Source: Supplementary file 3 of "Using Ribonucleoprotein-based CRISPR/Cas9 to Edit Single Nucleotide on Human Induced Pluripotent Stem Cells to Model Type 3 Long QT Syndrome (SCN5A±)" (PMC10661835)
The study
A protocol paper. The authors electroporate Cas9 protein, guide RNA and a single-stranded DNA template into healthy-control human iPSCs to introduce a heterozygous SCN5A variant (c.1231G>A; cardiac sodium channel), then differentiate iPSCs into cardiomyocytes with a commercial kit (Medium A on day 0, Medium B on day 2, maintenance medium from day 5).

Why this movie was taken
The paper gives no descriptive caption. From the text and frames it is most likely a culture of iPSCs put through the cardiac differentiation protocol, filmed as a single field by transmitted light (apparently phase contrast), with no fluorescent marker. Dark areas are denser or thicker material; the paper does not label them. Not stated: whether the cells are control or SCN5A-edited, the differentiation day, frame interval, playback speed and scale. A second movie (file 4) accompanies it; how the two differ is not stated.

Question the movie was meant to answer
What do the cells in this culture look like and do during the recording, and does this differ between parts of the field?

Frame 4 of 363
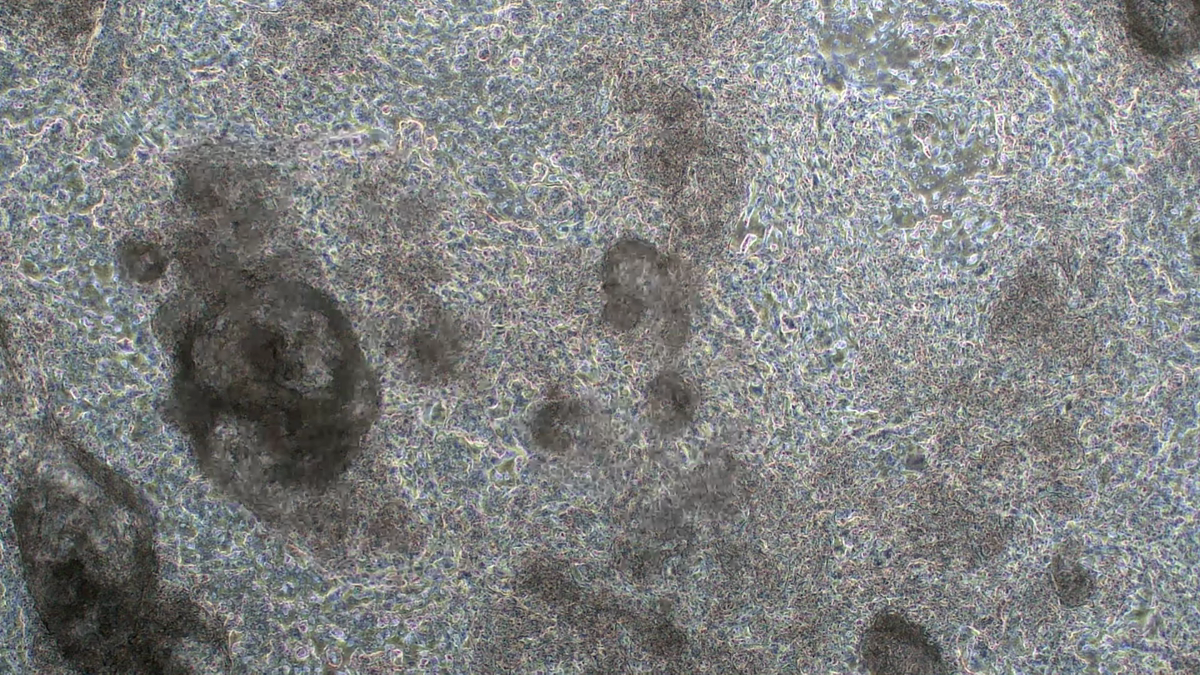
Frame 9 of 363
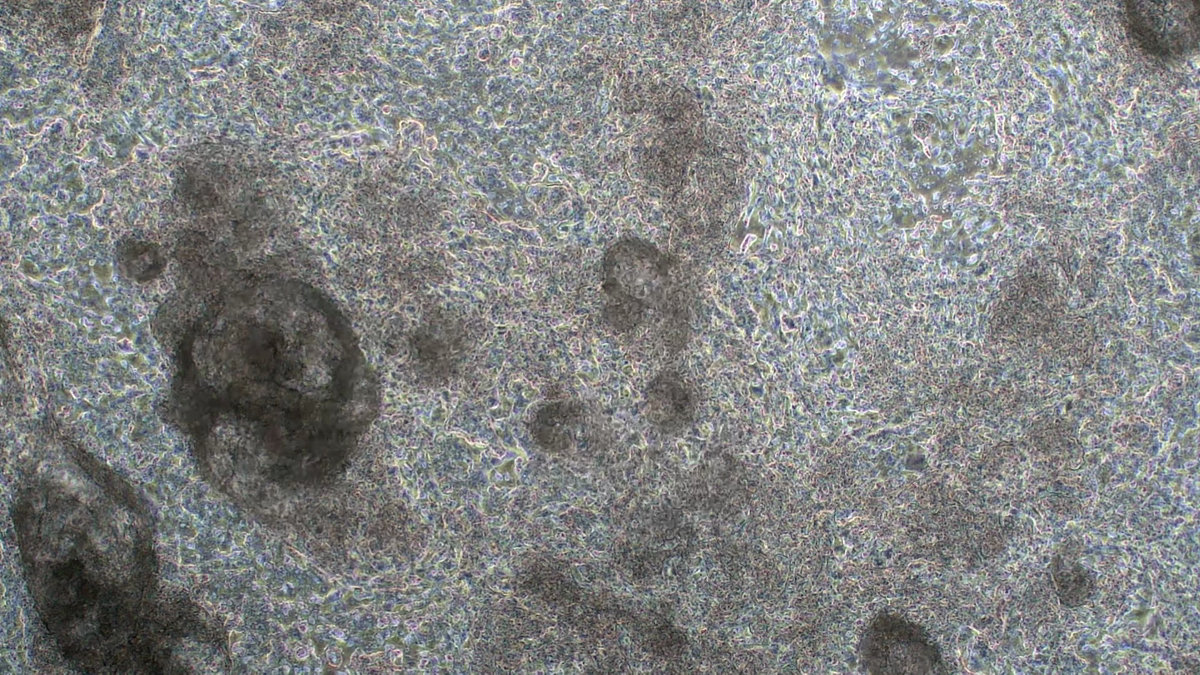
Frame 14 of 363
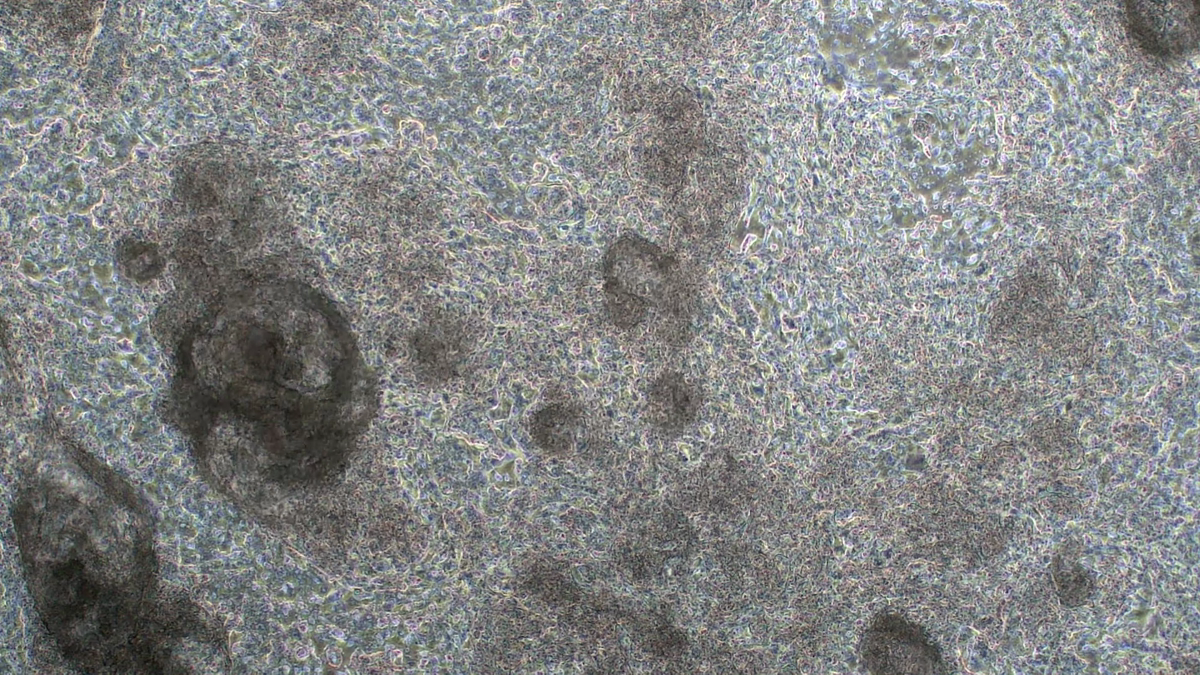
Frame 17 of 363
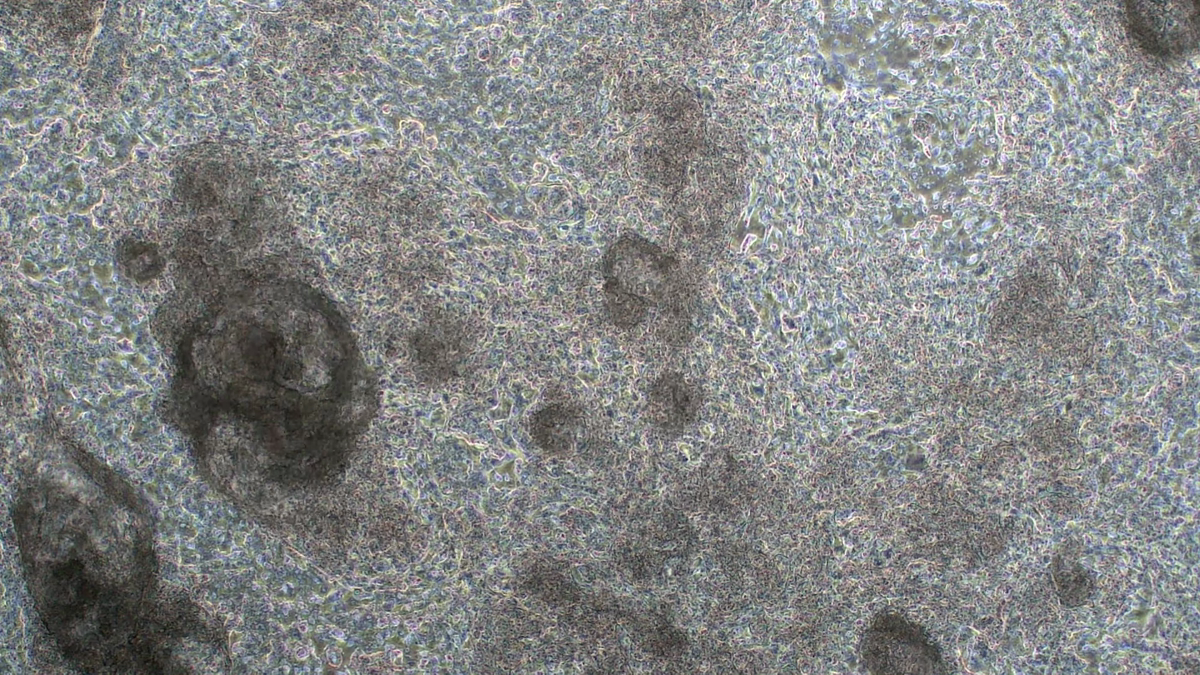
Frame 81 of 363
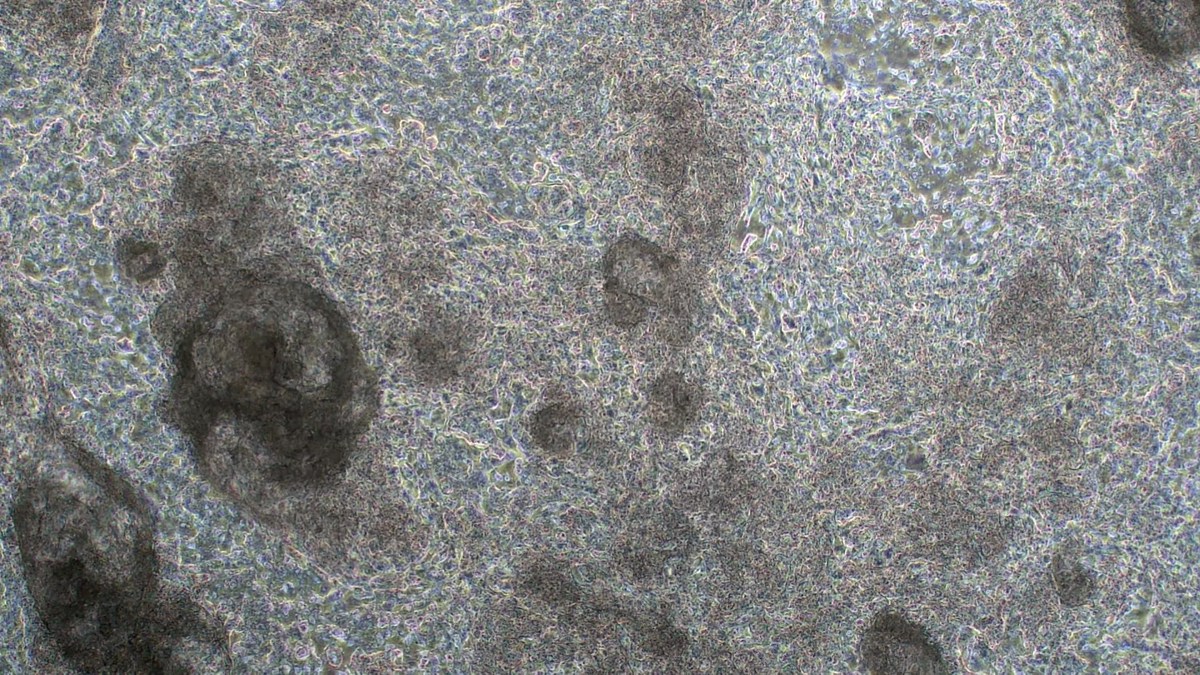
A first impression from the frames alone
Every contraction caught partway spreads in the same order from around the large mound. Seen: in pictures that catch a beat partway (for example 51, 196, 246, 261 and 363), the foot is furthest along, then the upper lobe, then the large mound, the two-lobed mound and last the dense sheet. The notes record this order in all 12 such beats. Known: coupled heart muscle normally conducts far faster than the eye can follow, and poor coupling or thin strands slow it. Inference: one stable pacemaker region lies near the large mound, with slow or winding conduction outward. Pulling by early tissue could produce part of the lag. Since the frame interval and scale are unknown, no velocity can be given.

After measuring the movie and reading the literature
Each beat spreads the same way across tissue
In this dish of lab-grown human heart muscle, in 20 of 21 pictures that catch a beat partway, the left side is shortening clearly ahead of the right side, as expected of coupled tissue driven from one place.

What cannot be settled comes first: no voltage or calcium was recorded, and frame rate and scale are unknown. Pacemaker location, electrical conduction and its speed are therefore untested.

What is seen is solid but narrower than first reported. The field holds a beating patch on the left and centre, with most of the right side still. The file repeats each camera image two or three times, leaving about 144 distinct pictures and 22 beats. Judged by local shortening, the left group (foot, flank of the large mound, upper lobe) was ahead of the right group (two-lobed mound, right sheet) by more than twice the resting noise in 20 of 21 pictures, each from a different beat; the remaining picture was at noise level. A test that needs no beat alignment gave left before right in 22 of 22 beats. The foot led the right sheet by 0.65 camera frame (95% range 0.54-0.71). Maps from separate halves agree (r=0.98), and a simulated simultaneous contraction gave no lag.

Details of the reader's sequence change. By displacement the first steps hold in 20 of 21 pictures, but two-lobed mound versus right sheet is a tie, 10 to 11. By shortening the two-lobed mound is earlier in 19 of 21. The large mound shortens only weakly. Its core peaks very early, ahead of the foot in 22 of 22 loops, so its third place reflects displacement, and whether it is a true starter or is soon stretched by neighbours is open. Relaxation follows the same trend only loosely. A faint distal patch cannot be ordered beat by beat (8 of 22).

The ordinary explanation is best: coupled muscle driven from one side, contraction following excitation. Regional differences in the delay from excitation to contraction remain possible, because in similar sheets the two orders can differ (PMC7511828). Pulling contributes to displacement but would stretch, not shorten, the late tissue. 'Slow or winding conduction' is unsupported, and no delay concentrates at the bridge.

The companion movie shows its own repeatable upstroke order in 10 of 10 beats, though only 6 of 9 return strokes agree strongly. The source paper does not describe or plot this; its conduction map is from replated cells, and the other viewed figures and supplements do not show this culture. Stable pacemaking sites in stem-cell heart sheets (PMC5339708) and label-free contraction maps (PMC13586264) are published. What is new is only this field.

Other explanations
1) Near-simultaneous excitation with regional excitation-contraction latency: about 0.18. For: PMC7511828; region-dependent shortening durations. Against: graded left-to-right order, stable across beats. Not excluded without voltage or calcium.
2) Mechanical pulling as the sole cause of the shortening order: about 0.05. It contributes to displacement lag. Against: late right tissue converges strongly (0.024), where pure pulling should stretch it. No elastic model with a passive right side was run.
3) Readout, blending or duplicate-frame artefact: under 0.02. Order does not follow image rows; 0.65 frame over about 0.28 of the width exceeds what a column readout of at most one frame could give; simulation without lag. Motion blur exists.
4) Unconnected clusters in step by chance: under 0.02, given 22/22 loops; for the weak distal patch independence is not excluded.

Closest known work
All opened by keyword passages, not in full. Nearest: PMC5339708, MEA of human ESC-CM monolayers: circular waves from a small pacemaking group, map consistent over 20 min, changing over days; 35 to 120 mm/s with age. Same: stable origin and direction. Differs: electrical readout, uniform sheet.
PMC7511828: phase-contrast motion vectors plus field potential in hiPSC-CM sheets; excitation spreads one way but contraction starts at multiple sites. Same method type; warns against equating the two.
PMC13586264: label-free contraction isochrones in hiPSC-CM syncytia with spontaneous planar waves; origin not stable.
PMC4452796: stability of activation sites in rat monolayers.
PMC4710702: regional calcium synchrony in iPSC-CM clusters.
What is left as new: only this particular field, an undissected lumpy differentiation culture.

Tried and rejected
Displacement alone as an activation map: mixes shortening with dragging; convergence used instead. Per-beat half-rise by linear interpolation: scatters from about 0 to 1.2 frames because few images fall on each upstroke, with one of 22 beats slightly reversed. Loop area for neighbouring regions: also responds to contraction duration (for example bridge leads two-lobed 0/22 although onsets tie), so used only for left versus right. 'Mound purely passive': dropped, since the core shows weak early shortening. Delay concentrated at the bridge: not supported. First movie-2 test mixed stretch and convergence over 200 frames; rerun on all frames with convergence only. Velocity: not given. Lower-left dark mass: no measurable beat.

